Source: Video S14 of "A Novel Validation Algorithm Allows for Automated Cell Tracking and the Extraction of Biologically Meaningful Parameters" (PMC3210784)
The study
The authors develop software that detects cells in label-free time-lapse images, follows them from frame to frame and checks its own tracks for errors, in order to measure properties of cell cultures.

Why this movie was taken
It is position 10 of 10 filmed in one dish of adult stem cells from rat exocrine pancreas (passage 31, data set C), to test how reproducible the measurements are between positions. The cells are unstained, with no fluorescent marker, and no treatment is described; they grow on a polystyrene dish in medium with 10% serum at 37°C. Single greyscale panel, transmitted light, 4x phase-contrast objective; the exact contrast mode of this movie is not stated. Grey level is optical contrast, not a marker. The data set was filmed over three days; the frame interval is not given (10 or 15 min in the paper's other sets). Raw pixels are 1.6 µm, but the movie appears resized, so its scale is uncertain. No clock or scale bar is visible.

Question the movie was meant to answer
How do the number, size, shape, position and behaviour of the cells in this field compare over time, and what events happen to individual cells?

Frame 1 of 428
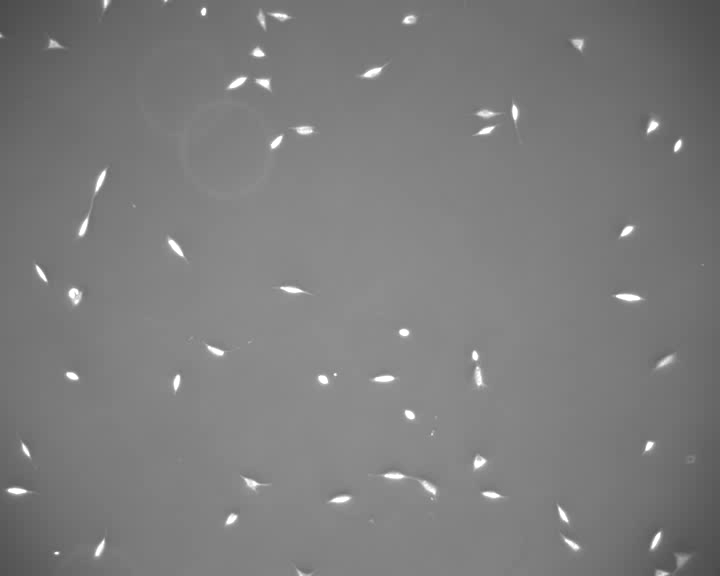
These are adherent stem cells from rat exocrine pancreas, at passage 31 and so already expanded over many generations in culture. Cells of this kind grip the plastic through integrin adhesions, extend actin-driven protrusions and pull the rear forward by actomyosin contraction; to divide, they usually round up, split, then respread. With no marker, contrast depends mainly on thickness and refractive index, so compact cells stand out while thin lamellae nearly vanish. The movie will test how division, death and migration change number, shape and spacing here, and whether this field matches the other nine.

The culture now is sparse, with roughly 50 to 55 cells and wide tracts of free plastic, so crowding should hardly restrict movement or growth. Most cells are attached and polarised, forming spindles with tapered ends, while a few spread into triangles with several protrusions. Some lie in pairs, two of them joined by a thin process; these may be sisters from a recent division or neighbours that met. A few compact, oval cells without visible processes could be entering or leaving mitosis, weakly attached or dying, which one frame cannot settle. Specks beside some cells are probably debris or cell fragments.

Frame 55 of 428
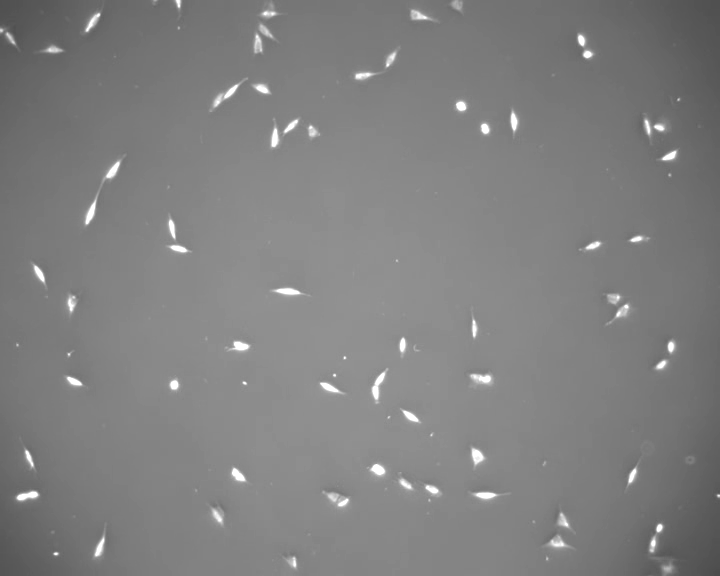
The culture is proliferating: many cells complete mitosis, raising the count to roughly 70, although some crossing of the field edges also affects it. The long spindle at mid-left shortens, splits and leaves two tapered daughters at an angle. Beside the lower centre, a cell of the formerly linked pair loses its connecting process, rounds and yields two compact daughters. The flat cell right of centre contracts and is now elongated and double-lobed, apparently dividing. Rounding probably reflects loosened adhesions and a tense actomyosin cortex that makes room for the spindle; daughters then rebuild adhesions and spread.

Rounding and splitting take few frames, while daughters separate slowly, so many of the new pairs are sisters. If 428 frames span three days, this interval is about nine hours. Several initially compact central cells simply lengthened without dividing, which favours respreading over mitotic entry or death. The linked upper-left pair stays joined, and other round cells may be entering mitosis.

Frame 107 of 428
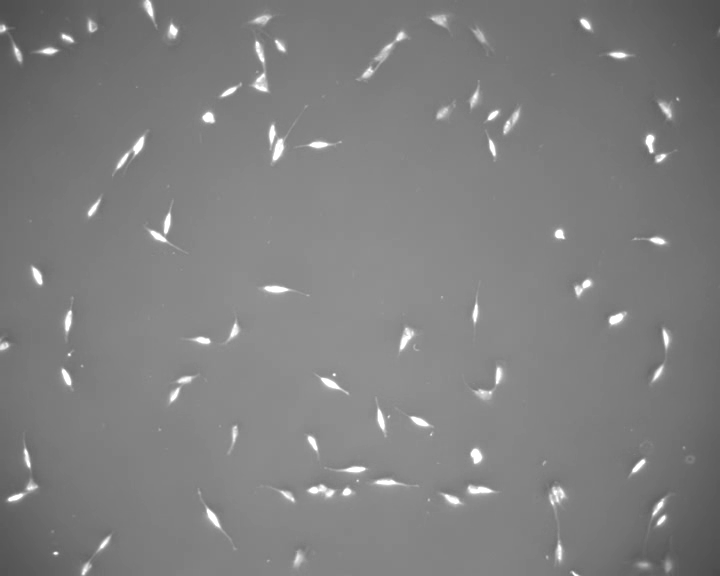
The culture keeps proliferating, now at roughly 80 to 85 cells, and several compact cells prove to have been mitotic. Both isolated round cells in the upper right-centre split, the first into flat daughters that spread quickly. The double-lobed cell right of centre also completes division, but its daughters elongate in a V and are still touching at the end, so cytokinesis far outpaces sister separation. A spindle near the lower left rounds, splits and respreads within this interval. New round cells mark probable further mitoses: one migrated inward from the right side first, and the triangular cell below the V stayed spread until nearly the end.

Migration also rearranges contacts. In the centre, one sister leaves the other and closes on a neighbour until their bodies overlap, which does not show fusion. The linked upper-left pair has become three cells, probably through division, with the lowest now apart. I see no clear death; plastic remains plentiful, so space probably does not yet limit growth.

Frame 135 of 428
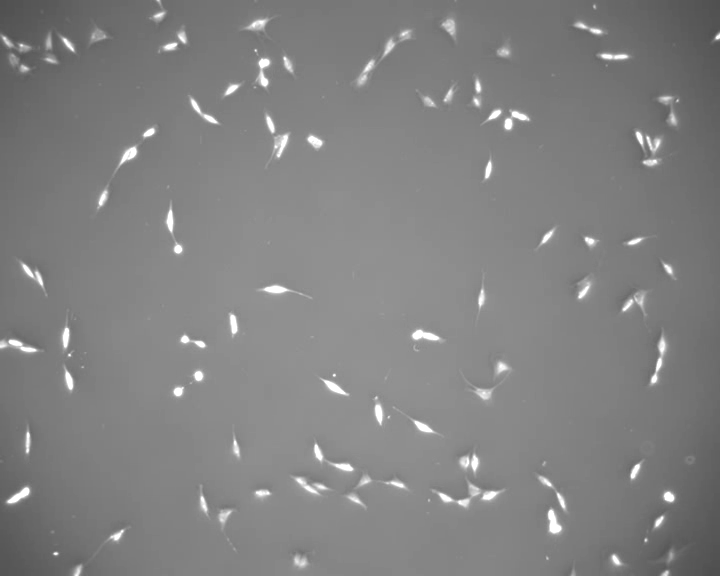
The culture enters a burst of mitosis, reaching roughly 120 cells, and related neighbours tend to divide together. Left of centre, two adjacent cells round up almost simultaneously; one has split, while the other is lengthening. Just below, both members of another pair have now rounded, still joined by a thin strand, probably a retraction fibre. If these pairs are sisters, inherited cell-cycle timing would explain the near-synchrony; shared surroundings could also contribute. Synchrony is not universal: in the V-shaped pair to the upper left, only one cell has rounded.

All three isolated round cells flagged earlier as probably mitotic did divide. The pair below the V right of centre stays side by side, whereas the daughters of the round cell farther up and right move apart and respread. The long lower-left spindle rounds, splits and leaves flattened daughters within about 14 frames. Clusters therefore grow mainly by division outpacing dispersal, while the middle stays open. I see no clear death.

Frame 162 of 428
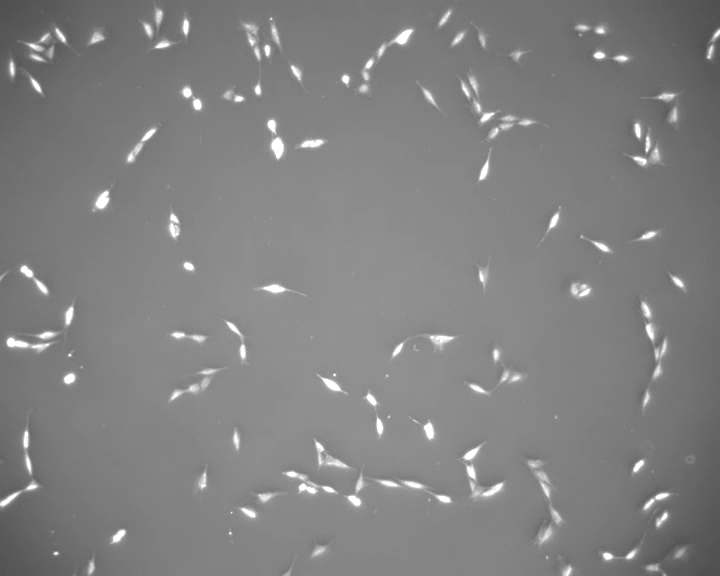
Rapid division continues, lifting the count to roughly 150, and neighbours again divide nearly together. Both rounded cells joined by a strand left of centre split within about four frames, and their daughters flatten as one cluster. At lower centre, two adjacent spindles round together; one has split within five frames, the other is still compact. In the chain just under the pair below the V, two probable sisters divide in succession, one rounding at about 142 and the other at about 150, while the pair itself stays undivided. Shared ancestry or surroundings could explain this timing, but the central spindle remains undivided.

Touching pairs are not always sisters, a caution to my earlier reading. In the upper-left chain, the middle cell divides, then the chain breaks between its daughters, each staying with an older neighbour. Likewise, the rounded cell of the upper-left V splits by 140, and one daughter joins its undivided partner. Cell contacts or retained fibres probably guide this. The lobed body right of centre is two overlapping cells at 155; one rounds at 157 and a multi-lobed cluster follows by 162, so overlap with division explains it better than blebbing or death.

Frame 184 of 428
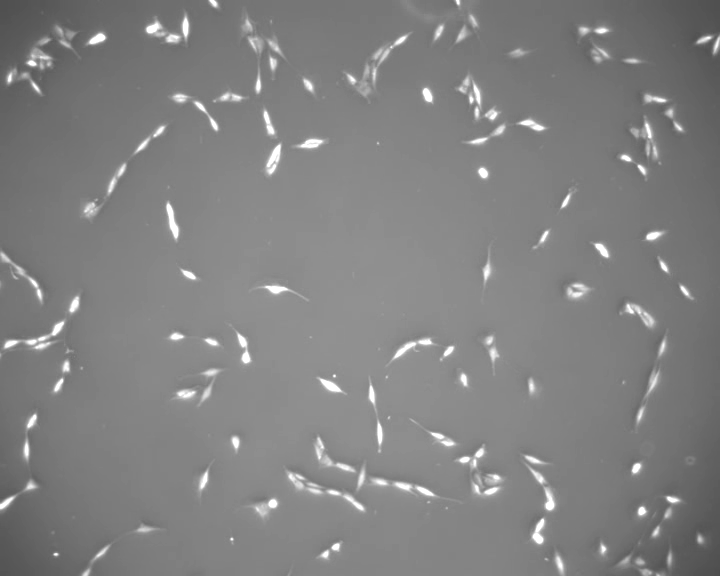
Rapid division continues, raising the count to roughly 180, and two isolated spindles show that cells keep their orientation through mitosis. The spindle above the lobed body is elongated at frame 169, a ball by 173, lengthening by 177 and two cells by 180, and its daughters then separate along the mother's old axis. The spindle near the right edge does the same from 180 to 184. Retraction fibres and remaining adhesions probably preserve the axis, as shown in other cultured cells, orienting the spindle and guiding respreading [PMC7614879].

Two neighbours in the upper right round together and divide. In the arched pair, the triangular cell rounds and splits. The right-hand chain breaks as its upper cells contract; a flattened, multi-part cluster follows, probably after division. The lobed body rounds again in part at 166 and flattens into about four lobes by 171, so overlapping sisters probably divided in turn, which makes death unlikely. Two spindles in the upper right-centre have newly rounded, while the central spindle remains undivided.

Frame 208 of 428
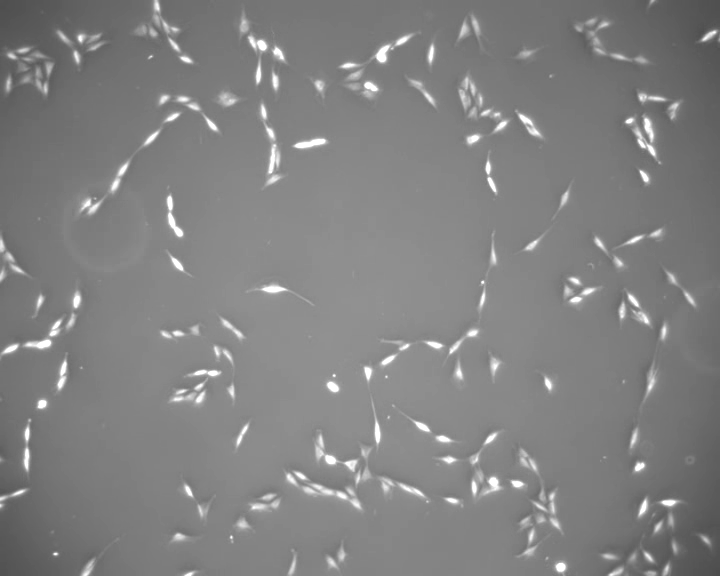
Rapid division continues, raising the count to roughly 230, and it now sweeps a column of neighbours left of centre. Most are spindle-shaped or partly spread at 184, several are compact by 188, and many elongate by 192. The lower spindle becomes two linked daughters and the pair beside it forms a small cluster; in the linked pair above, the right cell rounds first, then the left. Another ball has two lobes by 190, and its daughters stay end to end, looking like one long spindle; near-synchrony across this column could reflect kinship or shared surroundings. The nearby trio divides in succession to about five or six cells.

The lobed body opens into separate cells, supporting overlap and arguing against death. The tall spindle right of centre divides along its axis, and its lower daughter meets the arch's lengthening chain. Oriented division plus elongation thus bridges open plastic. The undivided central spindle hardly moves, whereas the cell to its lower right stays rounded from about 200 without splitting, so its fate is open.

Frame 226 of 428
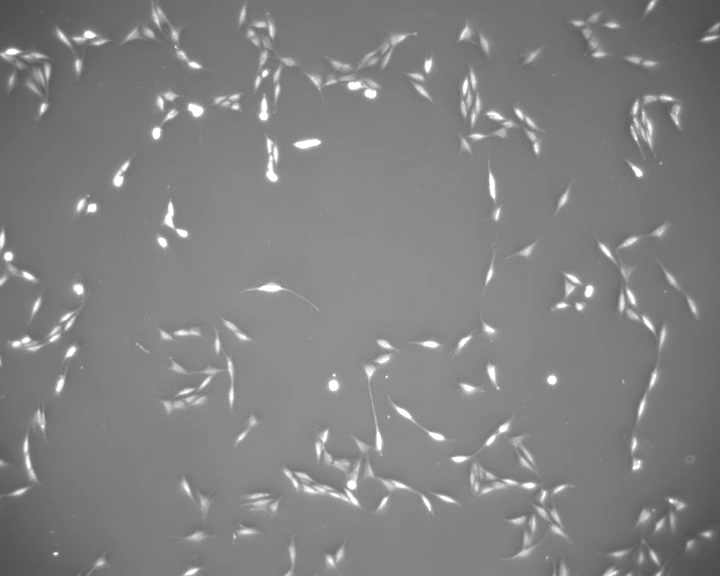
Rapid division continues, lifting the count to roughly 255, and rounding now breaks apart chains that linked cells. The arched upper-left chain is stretched and nearly continuous until 217; one middle cell is compact by 220, another near its lower end and one on the arch by 223, and by 226 only separate clumps remain. Mitotic contraction and loss of adhesion probably snap the thin contacts, though tension from migrating neighbours could help. The staggered rounding again suggests related cycles or shared surroundings.

The flat body beside the arch is a ball at 217 and a cluster of at least three cells by 220. Overlapping cells dividing together, or a multipolar division, could explain this.

Bridges are transient: the one at centre has opened into separate spindles, while the right-hand groups now meet in a long line. The central spindle stays undivided. The cell to its lower right has been rounded for about 26 frames, far beyond the few typical here, favouring mitotic delay or failing health, but death remains unproven.

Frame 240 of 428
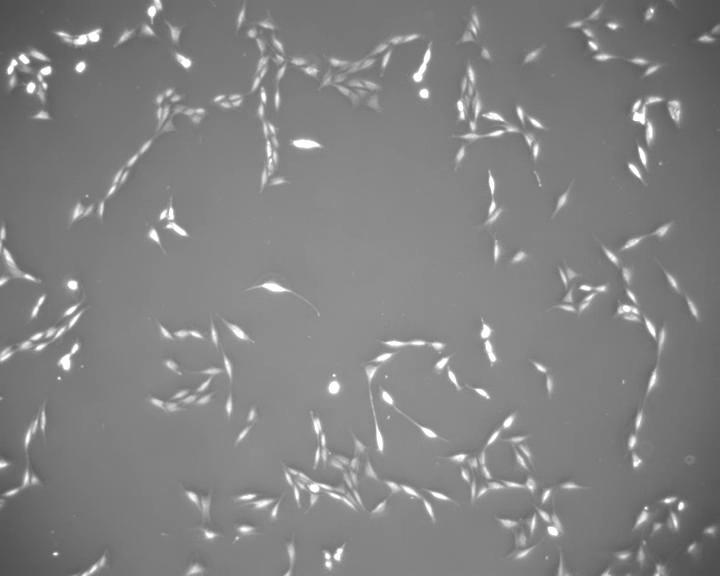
The broken upper-left arch rebuilds, so mitotic rupture of these chains is reversible. Its compact cells lengthen into daughters along the old chain line by 231. By 240 the spindles form a nearly continuous strand, probably guided by retained fibres or matrix left on the plastic. This repair comes mostly from division and respreading in place, with little migration.

Rapid division continues, lifting the count to roughly 290. Synchrony is sharpest in the upper-left corner: a fan of spindles remains spread through 235, yet about five are balls by 238. That fits a clone with shared cycle timing, though crowding or shared surroundings could contribute. Around the right-centre, several neighbours also round and split within a few frames, and the isolated ball there becomes two linked spindles.

Not every rounded cell progresses. The ball near the undivided central spindle has persisted about 40 frames, and another atop the left-edge chain at least 14; arrest or failing health is likely, but neither has visibly died.

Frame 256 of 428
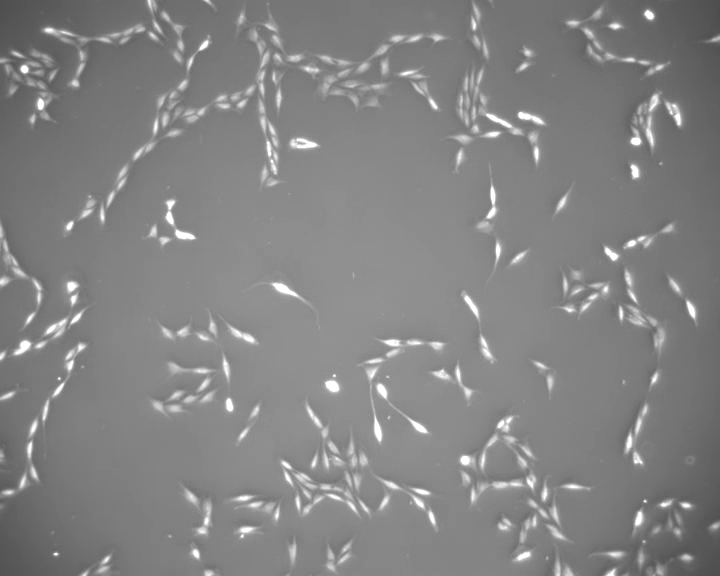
Division now knits separate groups into a network while the count rises to roughly 350. Rounded cells in the upper-left corner respread as a dense spindle patch by 248, confirming that most were mitotic. The repaired arch joins the tall strand beside it and a chain above. At the left edge, a compact group near the chain also respreads and, by 256, links to the spindles below. Existing processes or matrix probably guide these connections.

Synchrony is loose even among touching neighbours. On the right, the outer cell of a pair rounds at 245 and becomes two by 251; its partner and the spindle topping the adjacent line round together at 253 and are splitting at 256. That last rounding breaks the line again.

The ball near the undivided central spindle is now irregular after about 56 frames, strengthening the case for arrest or ill health. The left-edge one persists but seems linked to the chain below, making death there less certain.

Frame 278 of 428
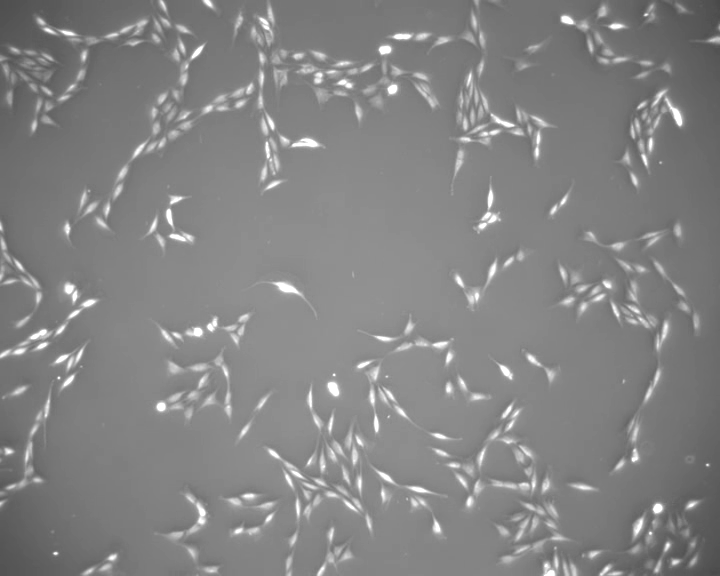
Rapid division continues, lifting the count to roughly 400 to 420, and dividing cells both rebuild old links and create new ones. At lower centre, the two cells joined by a long thread round almost together by 260 and the thread is lost. By 263 the outer cell is two spindles and the inner is splitting; their daughters then re-form the strand along the old line, again favouring guidance by retained fibres or matrix.

Traction also shapes the network. Right of centre, a short chain stretches until 263, then breaks: its lowest cell stays put while the rest pull back toward a spindle touching them, probably by actomyosin contraction. An isolated neighbour rounds at 267, divides by 271, and its daughters extend this new V.

In the upper band, several cells round almost together from 274, soon after its tip meets the next strand. The ball beside the undivided central spindle persists after about 78 frames, so prolonged arrest or ill health remains likelier than normal mitosis.

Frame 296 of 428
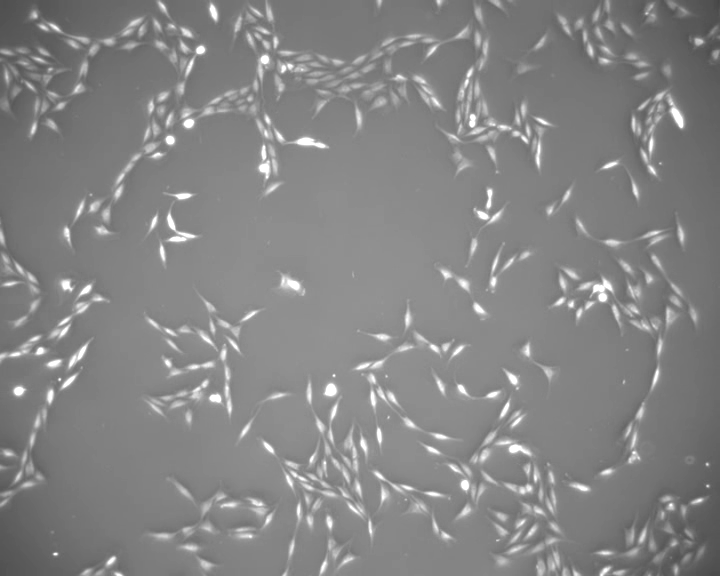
The central spindle, undivided throughout my notes, finally rounds: it still has long processes at 287, is a ball at 290 and 293, and by 296 is broad and angular. Its outline had grown nearly twofold since the start, so it was probably progressing slowly toward division. This looks like delayed mitotic entry followed by respreading or division, but I cannot yet see two clear daughters. Lack of neighbours alone does not explain its delay, since other isolated spindles divided promptly.

Division continues elsewhere, with the count probably at 470 to 490. In the upper band, the rounded cells respread by 281, confirming that most were mitotic, and later divisions help build several rows of aligned spindles, probably guided by neighbours. The two groups left of centre merge as daughters elongate across the gap. The V right of centre opens by 287 as a cell on its right arm rounds; that cell's probable daughters align along the separated arm by 290. Several cells in the right-hand cluster round from 293.

The long-lived ball persists after about 96 frames, still favouring arrest or ill health.

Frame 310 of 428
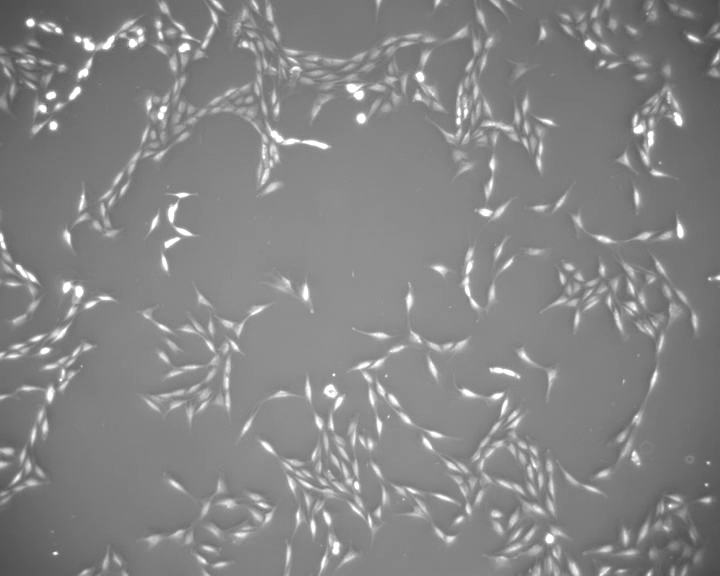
The chain above the arch, in the upper-left corner, enters a near-synchronous mitotic wave: most of its cells are still spindles at 303, several are rounded by 305, and it is a string of about a dozen balls by 310. Rounding in this corner last peaked at about 240 to 250, so the return after some 60 to 70 frames probably marks the next cell cycle of related lineages, about 10 to 12 hours if the movie spans three days. The count, perhaps 540 to 570, has doubled about every 80 frames since 107, slightly slower.

The arch just below keeps its own time. Its upper cells round by 296 and lower ones at 298 to 301, about 75 frames after it broke at 220 to 226, but the strand is continuous again by 303; in its thicker parts, neighbours probably hold the line together. Different phases in adjoining groups favour lineage timing over one signal across the dish.

The late central spindle has divided: two cells are separate by 300, one spread and one a spindle by 310, which favours delay over permanent arrest. The long-lived ball at lower centre becomes an irregular body with a darker middle by 310, without clear shrinkage; flattening and degeneration are both possible.

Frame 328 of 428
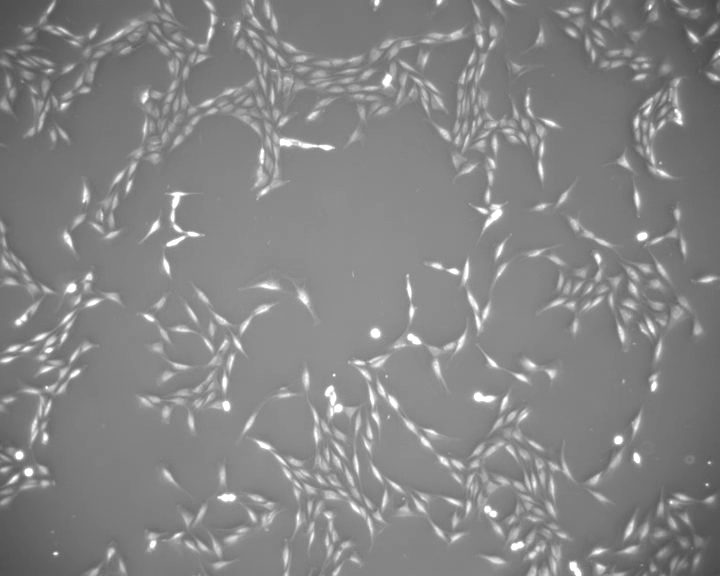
The near-synchronous wave in the upper-left corner chain proves to be mitosis: its balls lengthen into spindles by 316 to 319, and by 328 they form a thicker, nearly continuous band. This rupture and repair, like the arch's before it, favours division and respreading in place. The count is probably 610 to 650, with no clear sign of contact-limited growth, although the large central clearing remains almost empty because daughters mostly stay with their neighbours.

Right of centre, migration and division remodel links separately. A curved strand reaches the group above by 316, but the bridge breaks by 325 as its upper cell shortens toward that group, probably under contraction or early mitotic rounding. Nearby, two spindles are balls at 322 and pairs by 325; the vertical one keeps its mother's axis. In the right-hand chain, a cell rounds at 316, the line is restored by 319, then another breaks it by 328.

The long-lived body elongates from about 318 and has two lobes by 328, touching a neighbour below. Late respreading, late division and degeneration all remain possible.

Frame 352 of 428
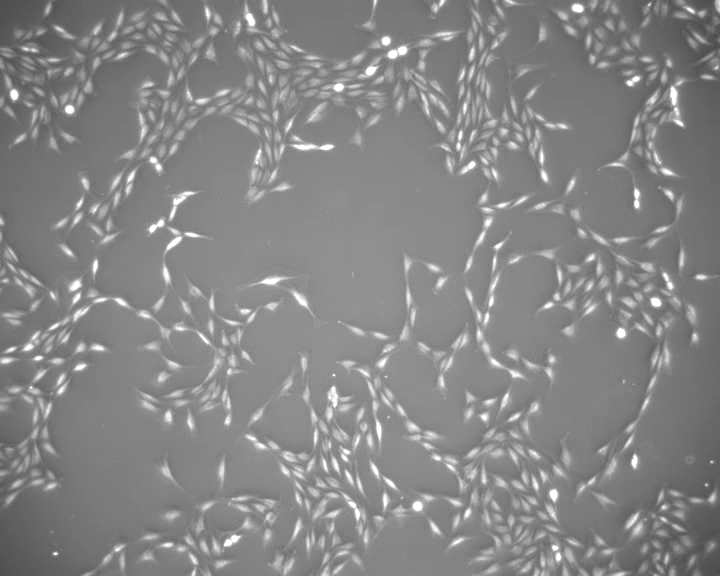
The culture now joins formerly separate groups into a network, mainly as daughters lengthen across gaps, while the count probably reaches 720 to 780. At the lower right, a ball beside the broken strand divides by 332 and the gaps close by 336; the line then persists. The bridge that broke right of centre also re-forms by about 340. Near the middle, the isolated ball at 328 yields cells that align and join the neighbouring chain by 340. They extend toward the two central cells, nearly linking left and right groups. Left of centre, the left-edge chain reaches the neighbouring cluster. Retained fibres, matrix or contact guidance probably steer this.

At least four upper-band cells are rounded at 352, about 75 frames after that band's earlier wave. This probably marks another cycle, though timing remains staggered. The long-lived body at lower centre stays elongated and two-lobed. The compact body beside the right-hand strand was a spindle in the first frame and has not divided since, nor grown clearly; arrest or ill health is plausible in both, lysis unproven. The large clearing remains open, so growth still follows occupied paths.

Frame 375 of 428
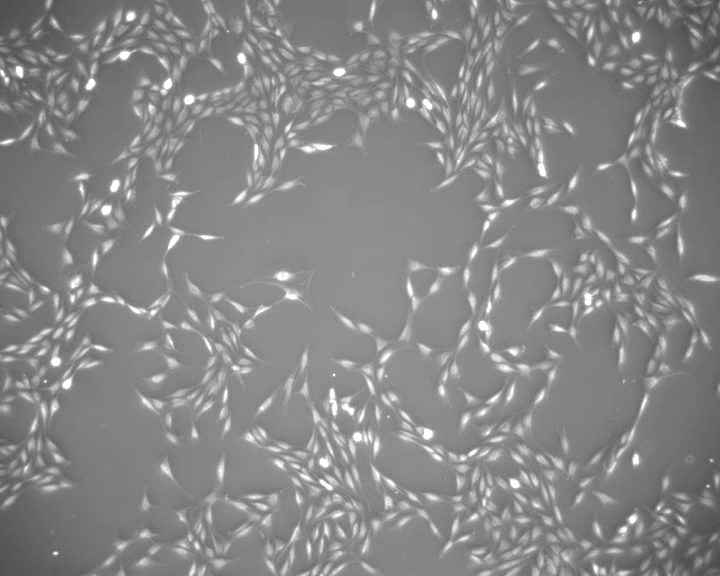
The culture keeps dividing, probably to 830 to 900 cells, but mitosis is now scattered through dense bands that mostly stay intact. The upper-band cells rounded at 352 have respread by 363, confirming mitosis. In the upper-left arch, cells round a few at a time from about 355 to 370, whereas its earlier rounding was packed into about eight frames near 298. Synchrony there has probably decayed as sister cycle lengths diverge, and thicker bands let neighbours bridge each gap. About five cells in the corner chain above are balls at 375, some 65 frames after its last wave, probably the start of another cycle.

Thin links remain vulnerable: the top cell of the strand right of centre rounds at 367, is splitting at 371, and its elongating daughters largely restore the line by 375. Just above, three neighbouring bright cells or doublets appear together at 371 and have flattened by 375, so local synchrony persists.

The near-link at centre fails: the lower cell retracts its long process between 360 and 363, and both cells broaden, probably after losing grip at the tip. The long-lived body now shows two bright parts end to end; late division, fragmentation or a neighbour lying against it could explain this. The compact body by the right-hand strand stays undivided.

